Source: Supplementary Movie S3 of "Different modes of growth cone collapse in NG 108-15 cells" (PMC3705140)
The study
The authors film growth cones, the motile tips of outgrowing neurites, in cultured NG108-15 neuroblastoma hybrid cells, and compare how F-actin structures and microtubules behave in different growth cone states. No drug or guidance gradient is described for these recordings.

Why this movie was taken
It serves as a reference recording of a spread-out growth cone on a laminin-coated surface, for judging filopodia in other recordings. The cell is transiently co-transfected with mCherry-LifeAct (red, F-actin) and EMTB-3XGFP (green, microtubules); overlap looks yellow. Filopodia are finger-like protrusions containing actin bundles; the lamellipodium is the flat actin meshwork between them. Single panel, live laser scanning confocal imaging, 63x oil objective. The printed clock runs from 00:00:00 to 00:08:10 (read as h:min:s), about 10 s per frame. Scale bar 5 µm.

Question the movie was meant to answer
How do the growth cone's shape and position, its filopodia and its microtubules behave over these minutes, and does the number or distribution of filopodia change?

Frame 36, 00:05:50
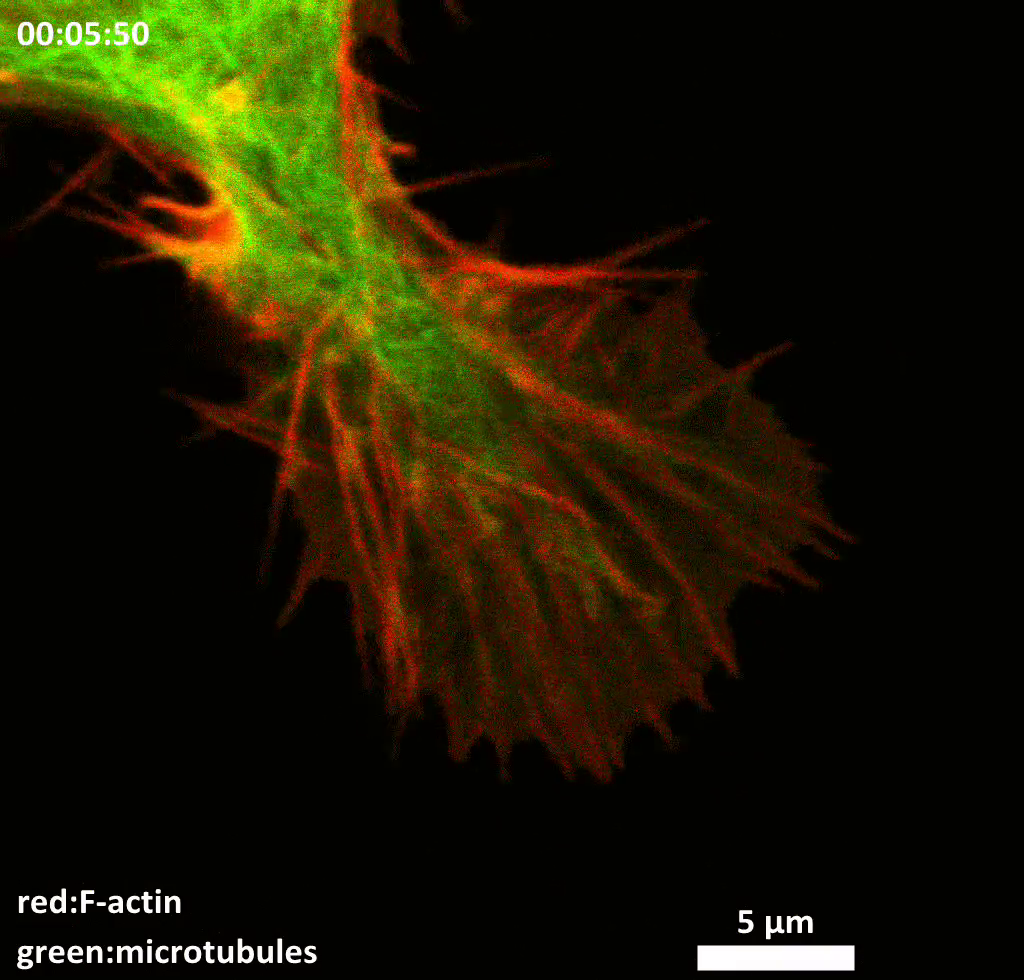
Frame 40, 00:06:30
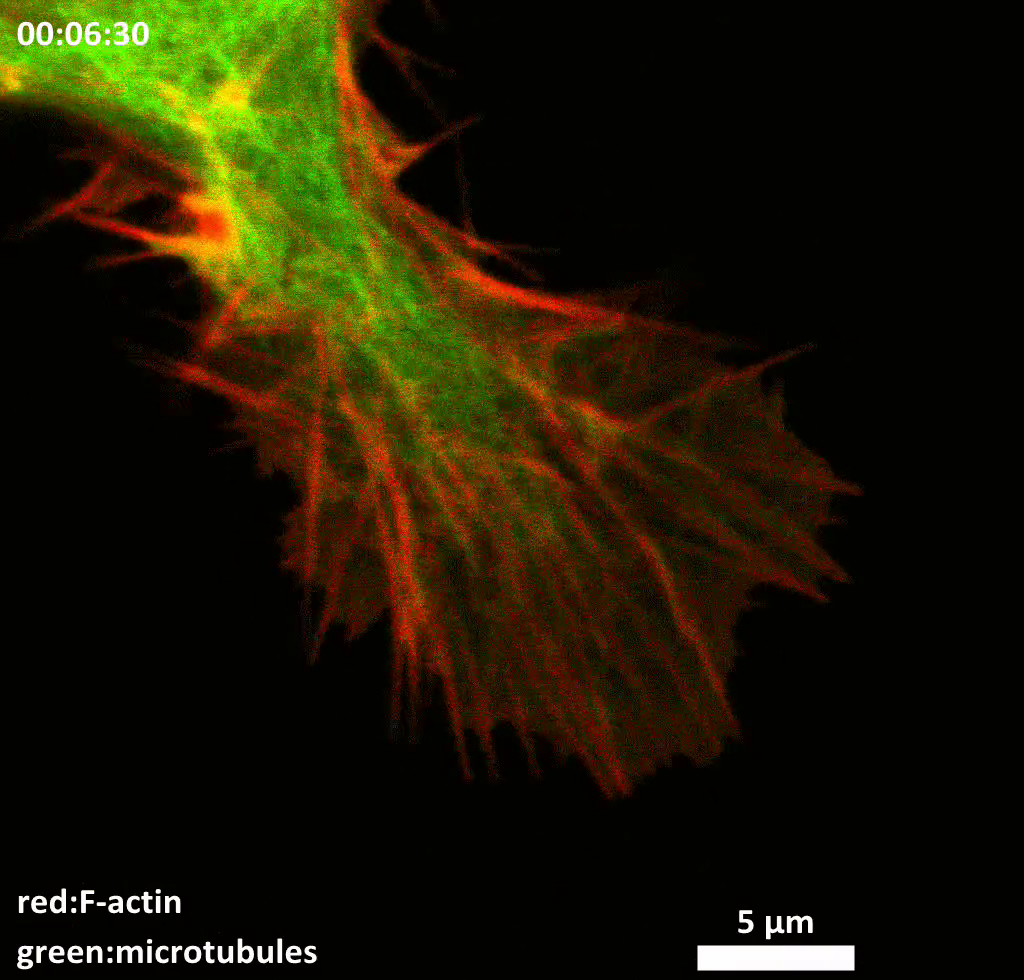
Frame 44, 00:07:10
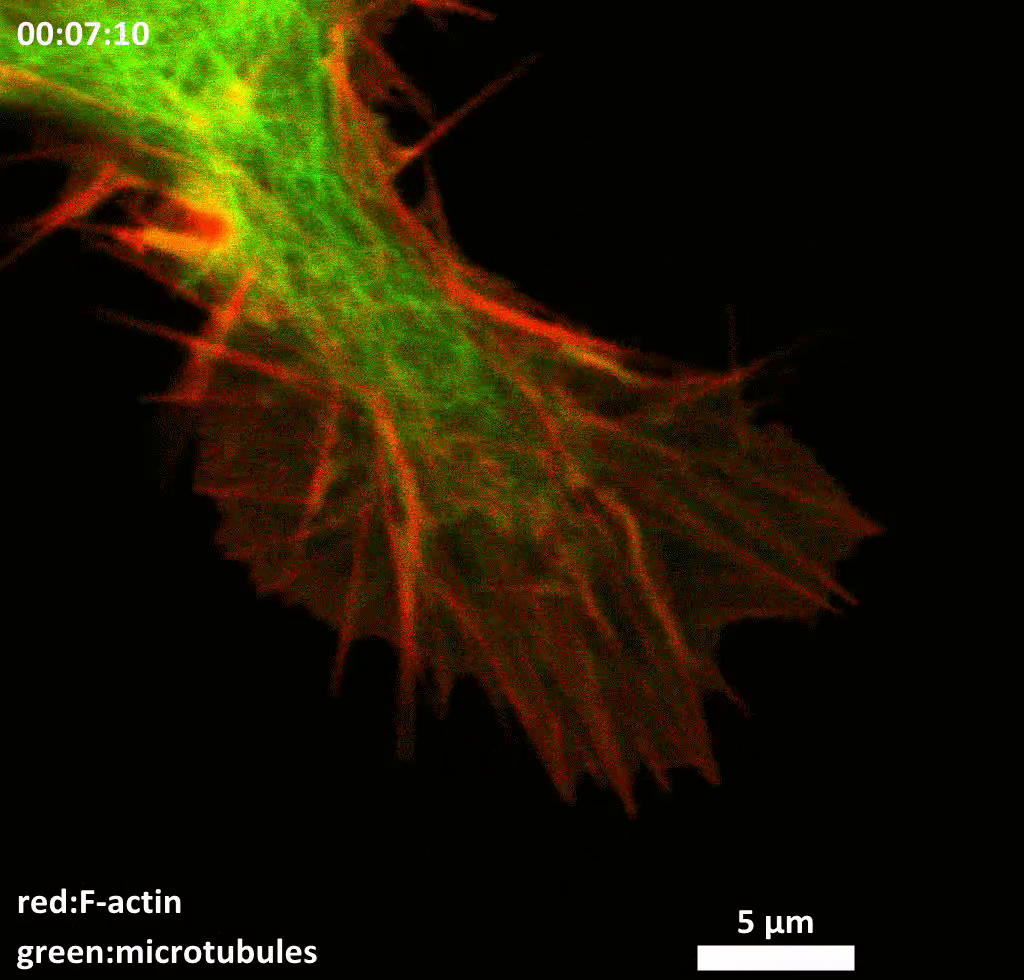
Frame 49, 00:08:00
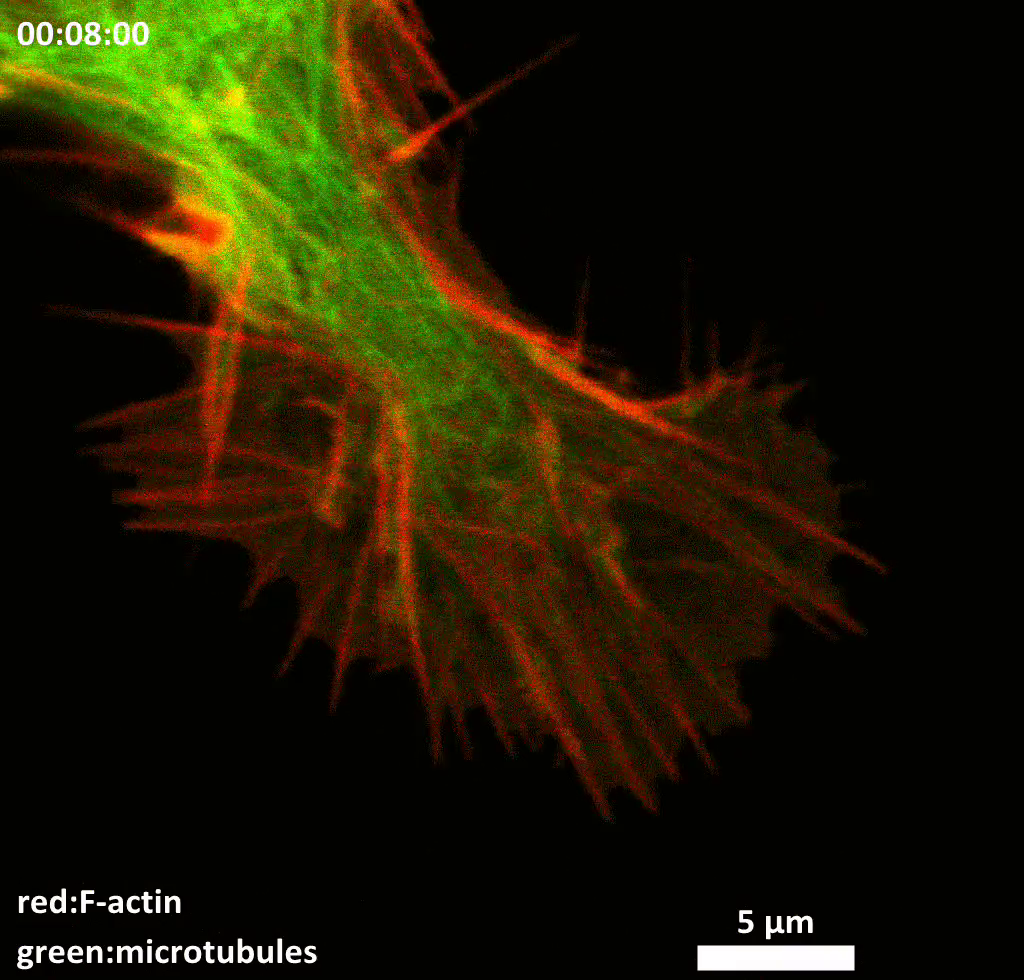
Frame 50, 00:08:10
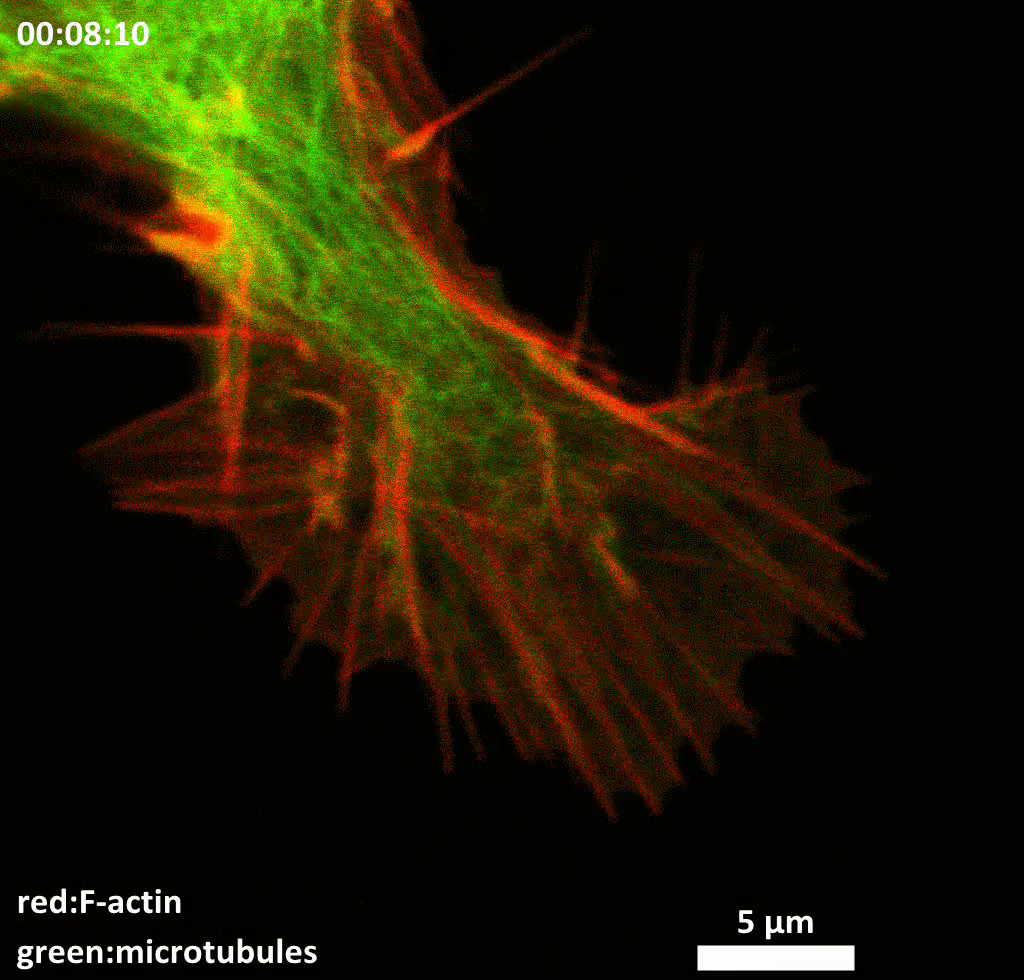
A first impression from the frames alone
The thickest flank bundles acquire an EMTB-positive core or streak while the advancing front stays EMTB-poor. Seen: from about 7:10, the thick neck-flank rib and the lengthening bundle beside the neck resolve in close-up into two LifeAct rails with EMTB signal between them. The far-flank bundle carries a short streak with both markers from 7:00. Thin ribs at the front show little of this. Known: microtubules can track actin bundles in growth cones. Inference: lateral zippering may trap or guide microtubules between merging bundles, so microtubules would enter through merged flank bundles and not at the leading front. The bundle beside the neck also lengthens outward by about 3 µm while interior actin generally moves rearward, so it might be a microtubule-supported protrusion or nascent branch. The notes call this bundle split but do not consider an EMTB core.

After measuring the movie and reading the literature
Microtubule signal between two actin rails, one bundle
In one of three thick side bundles of a spread nerve growth cone, a microtubule marker peaks between two actin rails half a micrometre apart, but marker streaks also appear at the front and earlier, so the flank is not a special entry route.

What could not be tested comes first: no single-label, volume or plus-end control exists for this movie, so whether the signal is a microtubule, and how it arrived, is inference.

The reader proposed that the thickest flank bundles gain a microtubule core while the front stays poor, and that zippering may guide microtubules in at the flanks. A sustained core is present in one of three bundles, in one growth cone. Beside the neck, LifeAct resolves into two rails about 0.5 µm apart, and from 7:30 to 8:10 EMTB peaks where LifeAct dips, in five of five frames. The excess is 8-13 grey levels; four of five frames exceed all 168 front rail pairs (maximum 9.6). Bleed-through predicts about 20 in the gap, against 45-66 measured. Against this, the lower confidence bounds (3.0-5.7) overlap the control range, I chose the segment after looking, and over a longer segment two frames peak close to one rail.

The far-flank streak is a true green excess, but by eye green lies in the sheet below the bundle before it lies along it at 7:00-7:10. This looks more like sideways capture than growth along the bundle. The thick rib was green before 7:10, and its peak is centred between rails in only one of four frames profiled.

The contrast with the front fails as stated. Streaks run in the front half of the fan at 5:10-6:00, and microtubules reach far out in the first frames. Thick-rib green is higher in front in some periods and in the flank in others, including the last (9.0 against 11.0). In the reader's favour, strong-green pixels are commoner in the flank throughout (6.1% against 1.6% late).

Green lies behind the actin tip of the lengthening bundle in all eleven frames, by only about 0.5 µm at 7:40, and this depends on thresholds. It gives no support to a microtubule-led branch, without excluding a later role.

The ordinary reading is best: microtubules lie along or between actin bundles that come together. Two of three sister movies show this more plainly, though I measured no two-rail core there. The source paper reports microtubules invading filopodia and being carried by their movement, and uses this movie only for filopodia number. The main rival is a thicker ridge of cytoplasm holding unbound EMTB. What remains that I did not find described is the slot position, in one bundle. The classic papers most likely to hold it were closed to me, and six of the paper's eight figures were seen only as legends or captions.

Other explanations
1. Locally thicker cytoplasm between the rails, filled with unbound EMTB: about 25%. A broad peak about as wide as the gap fits; front pairs are flat sheet and do not exclude it. Not tested.
2. LifeAct bleed-through: about 2%. Green peaks where red dips, 45-66 against 19-22; the bound comes from free filopodia, not from single-label cells.
3. Channel misregistration or motion between channel scans: about 3%. Offsets <=0.1 µm against a 0.5 µm rail spacing, over five frames.
4. Zippering traps and guides microtubules and makes flank bundles the entry route (may coexist with the best reading): about 7%. For: more strong-green pixels in the flank. Against: front streaks, 1 of 3 bundles, no causal test.
5. Microtubule-supported protrusion or nascent branch (may coexist): about 5%. Green lies behind the actin tip in 11 of 11 frames, threshold-dependent; the gap between them was only about 0.5 µm at frame 47, and the movie ends too early to see a branch.

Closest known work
Nearest opened: PMC3705140 (the source). Same: cells, markers, microtubules in filopodia and carried by moving bundles. Differs: that account is of collapsing growth cones and gives no paired-rail core in the passages read. 
PMC9016625 (opened by keyword): cryo-ET of growth cones; diverse microtubule-actin contacts, no live merging. 
PMC9320987 (opened by keyword): spectraplakin linkers, background only. 
PMC8899016 (abstract only): branches arise from axonal filopodia by actin-microtubule coordination. 
PMC2174038 and PMC6763027: not in the open collection, so untested. 
Left as new: only the place of the signal, in the slot between two rails, in one bundle.

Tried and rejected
Bleed-through; misregistration; a late onset at 7:10 for the rib; a consistent front/flank difference in thick-rib green (front higher in frames 1-10 and 31-36, flank higher in 37-50); microtubule-led extension (threshold-dependent). The G/(R+15) ratio map did not show cores well: bundles look dark in it, which means green per red is lower on bundles than in the sheet.

